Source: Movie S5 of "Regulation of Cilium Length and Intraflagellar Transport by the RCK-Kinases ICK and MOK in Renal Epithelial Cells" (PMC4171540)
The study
The authors work with mouse kidney collecting duct cells (IMCD-3), which carry primary cilia. They study two related kinases, ICK and MOK, in relation to cilium length and to intraflagellar transport (IFT), the microtubule-based transport system of cilia. For this they set up live imaging of several fluorescently tagged IFT proteins.

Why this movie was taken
It is one of a set of basic recordings, one per tagged protein. The cell is from a clonal line stably expressing KIF17-mCit, the kinesin KIF17 fused to the yellow fluorescent protein mCitrine; no drug treatment or knockdown is mentioned in the caption. Single panel, one channel shown in grey: brighter means more KIF17-mCit. The field shows one cilium; its base and tip are not labelled. Spinning-disc microscope, 100x objective. The printed clock runs from 0.000 to 39.216, in seconds, over 115 frames (about 0.34 s apart); playback is about 6 s. Scale bar 1 µm.

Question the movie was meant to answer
How is KIF17-mCit distributed in the cilium, and does its signal change position over time, and if so how?

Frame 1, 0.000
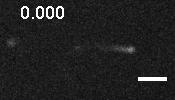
The primary cilium is a thin membrane-covered rod built on nine microtubule doublets that grow from a basal body, with their plus ends at the tip. Because it makes no protein of its own, IFT trains carry cargo in: kinesin-2 motors walk them to the tip and dynein-2 returns them. Heterotrimeric kinesin-2 is the main anterograde motor in mammalian cilia. KIF17, a homodimeric kinesin-2, enters the cilium by a nuclear-import-like, importin-β2-dependent route, and in other work it gathers at the tip and is largely dispensable for building the cilium. This recording asks whether KIF17 rides along the shaft like IFT proteins, or stays put.

At the start, KIF17-mCit is strongly polarised: it is densest at one end of the cilium and thins out over roughly 1 µm, with only a very faint trace continuing along the shaft. A plus-end motor that arrives faster than it leaves would produce this, so the bright end is probably the tip, though it is unlabelled. The dim, separate spot about 4 µm away could be a pool at the base, or KIF17 elsewhere in the cell. One frame cannot tell whether the faint shaft signal is moving trains, diffusing motors or noise.

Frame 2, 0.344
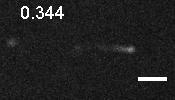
KIF17-mCit holds its polarised distribution over this third of a second: the dense pool stays at the same end of the cilium, with the same tail thinning back along the shaft. Small brightness differences within the pool are no larger than noise, so they do not show motors arriving or leaving.

The persistence is still informative. A protein of this size diffusing freely in a cilium would probably spread several tenths of a micrometre or more between frames, so the pool must be held there, by binding at the presumed tip, or continually refilled as motors walk in. One interval cannot separate the two, because exchange at steady state would look the same.

IFT trains in mammalian cilia typically move a few tenths of a micrometre per second, so a train would advance only about 0.1 to 0.2 µm here. The faint shaft signal shows no clear displacement, but it is too close to background to rule out transport. The separate dim spot also stays put.

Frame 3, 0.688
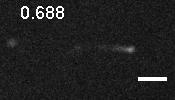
KIF17-mCit stays concentrated at the presumed tip, with no visible net gain, loss or shift of the pool. The slightly smoother look of its tail is within frame-to-frame noise. Retention or balanced exchange therefore both remain possible, and unchanged brightness cannot choose between them.

The faint shaft signal is a little more informative now. A weak patch of KIF17-mCit, nearly 2 µm from the dense pool, appears again at about the same place, so it is probably real signal rather than random noise. A motor walking at typical IFT speed should have moved roughly 0.1 to 0.2 µm, close to what can be resolved in so dim a patch, so its apparent stillness only hints at a paused or bound group of motors. No KIF17 train is seen leaving or joining the pool, and the separate dim spot, possibly at the base, also holds its position.

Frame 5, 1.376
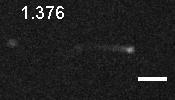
KIF17-mCit is still held at the presumed tip, and the pool becomes slightly denser: its core brightens by about 15% over these 0.69 s while the tail just behind it changes little. Motors may be moving the last fraction of a micrometre into the tip, although so short a rise could also be a small focus change. The pool itself does not shift, and its tail still thins back along the shaft.

The longer interval says more about the weak patch nearly 2 µm back. A train at typical mammalian IFT speed would have covered about 0.2 to 0.4 µm, but the patch stays within about 0.1 µm of its earlier position. Steady transport at that speed is therefore unlikely for this patch. KIF17 that is bound or paused on the axoneme would look like this, but so would motors walking at about 0.1 µm per second, because they would have covered only about 0.07 µm. The patch could also be a small pool at the ciliary base, in which case the separate dim spot, also still, would lie elsewhere in the cell. Sparse or single motors walking along the shaft could still go undetected.

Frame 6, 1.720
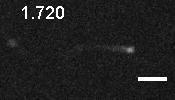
KIF17-mCit remains held at the presumed tip, and the system shows no clear change over this third of a second. The dense pool neither shifts nor visibly gains or loses motors, so the slight gain in its core seen by 1.4 s has not continued. Its tail still thins back along the shaft, as expected if the tip binds KIF17 or if arrivals and departures balance.

The weak patch nearly 2 µm back is now less distinct and merges into a faint, broken line of signal along the shaft. Motors could be spreading or detaching there, but so small a loss is within noise. Its centre now lies about 1.7 µm behind the tip, less than 0.1 µm closer than at the start, so bound, paused and slowly walking motors all remain possible. No train can be followed along the shaft yet, and the separate dim spot, still of unknown identity, holds its place.

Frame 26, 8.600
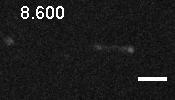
A group of KIF17-mCit motors has advanced along the shaft toward the presumed tip. The weak patch about 1.7 µm behind the tip at 1.7 s strengthens between 3 and 5 s, as more KIF17 appears from farther back, and it moves tipward as it does so. Its centre lies about 1.4 µm behind the tip at 4.8 s and about 1.1 µm behind it from 7.6 s, where it condenses and almost stops. The average speed is about 0.1 µm per second, slower than the 0.23 µm per second reported for KIF17 in mouse olfactory cilia (PMC4284812). That suits clustered motors walking slowly or intermittently toward microtubule plus ends, and it supports the bright end as the tip. It also means the early patch was neither a basal pool nor permanently bound.

The tip pool loses about 45% of its signal, mostly between 5 and 8 s. So abrupt a fall after a nearly level start is not expected of steady bleaching alone, and the pool does not blur. Motors probably left the tip or dispersed along the shaft. A trailing part of the pool did slide back by about 0.1 µm between 3.5 and 6 s, which may be a slow return movement, but it then merges with the advancing group. The separate spot shifted only about 0.1 µm, and its identity remains unknown.

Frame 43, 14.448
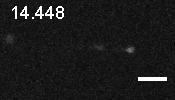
KIF17-mCit reaches the tip region in successive groups. The group about 1.1 µm behind the presumed tip at 8.6 s moved on to about 0.9 µm by 10.3 s and spread forward, nearly joining the pool. A second group then appeared behind it, about 1.5 µm from the tip at 11 s, and for a time the two formed one smear reaching back about 1.6 µm. By 13.8 s the rear had drawn in, and at 14.4 s a single patch sits about 1.0 µm behind the tip, with little KIF17 between it and the pool. The patch's own centre has stayed there for nearly 3 s, so its motors are pausing or accumulating rather than walking steadily. The first group also slowed near here, which hints at a preferred pausing site.

The tip pool is brighter than at 8.6 s, by nearly a fifth. Bleaching cannot raise the signal, and the pool's width across the cilium hardly changes. The gain is what would be seen if the front of the first group had joined the tip, although a small focus change remains possible. The separate spot is dimmer but has hardly moved.

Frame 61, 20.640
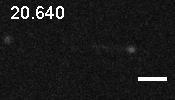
The paused KIF17 group has moved on toward the presumed tip and probably joined the pool there. The patch stays about 1.0 µm behind the tip until nearly 16 s, then advances to about 0.8 µm by 16.5 to 17.2 s. Over the next second it fades there while KIF17 builds up nearer the tip, forming a short tail centred roughly 0.35 µm back by 18.6 s. From 18.6 to 20.6 s this tail shrinks by about half while the pool brightens by over a quarter, and the signal of the two together is almost unchanged. That balance suits motors walking the last stretch into the tip pool, and it argues against detachment or bleaching as the main cause of the shrinking tail. The handover from patch to tail is inferred from their timing, because the patch blurs as it moves.

The pool had dimmed before this delivery, so motors are probably also leaving the tip, though no departing group is seen and bleaching contributes.

A fainter group followed, moving from about 1.7 µm to nearly 1.5 µm behind the tip between 15 and 18 s. By 20.6 s a very faint streak of KIF17 lies about 0.8 to 1.3 µm back, probably this same group arriving. The separate spot has shifted only about 0.1 µm and remains unidentified.

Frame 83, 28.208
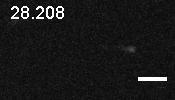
KIF17 in the faint streak has drawn in toward the presumed tip, so a further group appears to arrive. At 22 s the streak still reaches about 1.1 µm behind the tip; its rear then moves in, to about 0.45 µm by 25.8 s, while the signal close behind the pool grows. This gives a rough speed of 0.2 µm per second, although fading of the streak's rear would exaggerate it. The motors then sit in a short tail up to about 0.5 µm long from 25 to 28.2 s, as if queuing behind the pool.

The tip pool dims by over a third between 22 and 27 s, then begins to brighten again by 28.2 s as the tail weakens. A second cycle of this kind suits a pool that loses motors and is topped up by groups from the shaft. Bleaching adds to the overall dimming, and focus may add to the swings.

The separate spot has moved about 0.5 µm sideways while the presumed tip stays put, then fades further beside the clock, which partly hides it. Such independent movement makes my earlier suggestion of a basal pool less likely; the spot is probably KIF17 on a mobile structure elsewhere in the cell, such as a vesicle.

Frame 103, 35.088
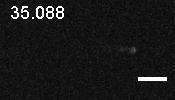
KIF17-mCit is still held at the presumed tip at 35.1 s, though the pool is dimmer and smaller than at 28.2 s. It did not dim evenly: it brightened a little until about 29 s, as the short tail merged with it, then lost about a quarter of its signal by 31 s and has been nearly level since. Its outer edge has moved by less than 0.1 µm, so the pool has neither dispersed nor moved back along the shaft. Net loss of motors, bleaching or drift out of focus could explain the dimming; no departing group is clearly seen.

A very faint streak of KIF17 lies about 0.7 to 0.8 µm behind the tip between 30 and 32 s, too weak to give a direction. By 33.7 s a short trailing group has formed about 0.4 µm back, and it stays there through 35.1 s, becoming slightly separated from the pool. A train at typical IFT speed would have crossed that distance in this time, so these motors are probably pausing or queuing near the tip. Farther back, KIF17 is barely above background, so sparse transport could be missed.

The separate spot is no longer detectable, having bleached, left focus or moved behind the clock.

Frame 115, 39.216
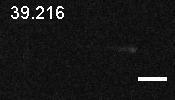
KIF17-mCit ends the recording still held at the presumed tip, with its outer edge hardly moved. The trailing group strengthens from 35.1 s and by 36 s is clearly separate from the pool, centred about 0.4 µm behind the tip. It stays at that distance until about 37.5 s, so these motors are paused or held. Between 38.2 and 38.5 s the gap fills, leaving a continuous tail through 39.2 s.

The pool dims until about 38.5 s, then recovers slightly in the last second as the gap closes. Motors may have walked the last 0.1 to 0.2 µm into the pool, but this rise is small enough to be noise, and motors spreading back from the tip would also fill the gap.

Over 39 s, KIF17 combines a persistent tip pool with intermittent groups that move along the shaft toward it, at about 0.1 µm per second where they can be tracked, and pause on the way. Pool brightness falls and partly recovers as groups arrive, which favours slow exchange over a fixed deposit. Return of motors from the tip is much less clear than arrival. Photobleaching the tip and watching it recover would measure exchange directly.

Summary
KIF17 is a kinesin-2 motor that walks toward microtubule plus ends, which lie at the ciliary tip. In this IMCD-3 cilium, KIF17-mCit forms a polarised pool at one end, very probably the tip, and that pool stays in place for all 39 s. Weaker groups of motors move along the shaft toward it. The first goes from about 1.7 µm behind the tip at 1.7 s to 1.1 µm at 8.6 s and 0.9 µm at 10.3 s. A second follows and pauses about 1.0 µm back from about 12 to 16 s, including 14.4 s, then advances to 0.8 µm by 17 s. As it fades, a short tail builds near the tip and shrinks again by 20.6 s while the pool brightens. A fainter streak draws in between 22 and 26 s, and tails of about 0.5 µm sit behind the pool for much of the rest of the movie.

The pool dims overall, but unevenly: it falls and partly recovers several times. Bleaching explains a steady decline but not the recoveries, so the pool probably loses motors and is refilled, perhaps with some motors bound at the tip. Focus changes could contribute to the swings.

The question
The movie answers most of it. KIF17-mCit is concentrated at one ciliary end, with little along the shaft, as the frames at 0.000, 1.376, 28.208 and 39.216 show. The main pool does not change position, but groups on the shaft do: they move toward the pool at about 0.1 µm per second, with pauses, most clearly up to 8.600 and between 14.448 and 20.640. This is slower than the 0.23 µm per second reported for KIF17 in mouse olfactory cilia and the 0.38 µm per second listed there for anterograde IFT in IMCD3 cells (PMC4284812). Movement away from the tip is only hinted at, between 3.5 and 6 s. Neither end is marked, but movement of a plus-end motor into the bright end supports its being the tip. Whether the groups ride on IFT trains cannot be told from one tagged protein.

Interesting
1. Two successive groups slow or stop about 1.0 to 1.1 µm behind the tip (7.6 to 9 s and 12 to 16 s). This could mark a preferred pausing site, perhaps where some axonemal microtubules end or their modification changes. Confidence is low from one cilium. Imaging KIF17 with an axonemal marker in many cilia, in three dimensions, would test it.

2. The tip pool brightens by over a quarter from 18.6 to 20.6 s while the tail behind it shrinks and their combined signal hardly changes. This looks like delivery of a group into the pool. Confidence is moderate, because a focus change could mimic part of it. Bleaching only the tip, sparse single-molecule labelling and a motor-dead KIF17 would separate binding, diffusion and walking.

3. A separate KIF17 spot, about 4 µm from the pool, moves about 0.5 µm by 28.2 s while the pool stays put, then disappears. It is probably on a mobile structure outside the cilium, such as a vesicle. Confidence is moderate for independent movement and low for identity. Co-imaging membrane, vesicle and basal-body markers would test this.

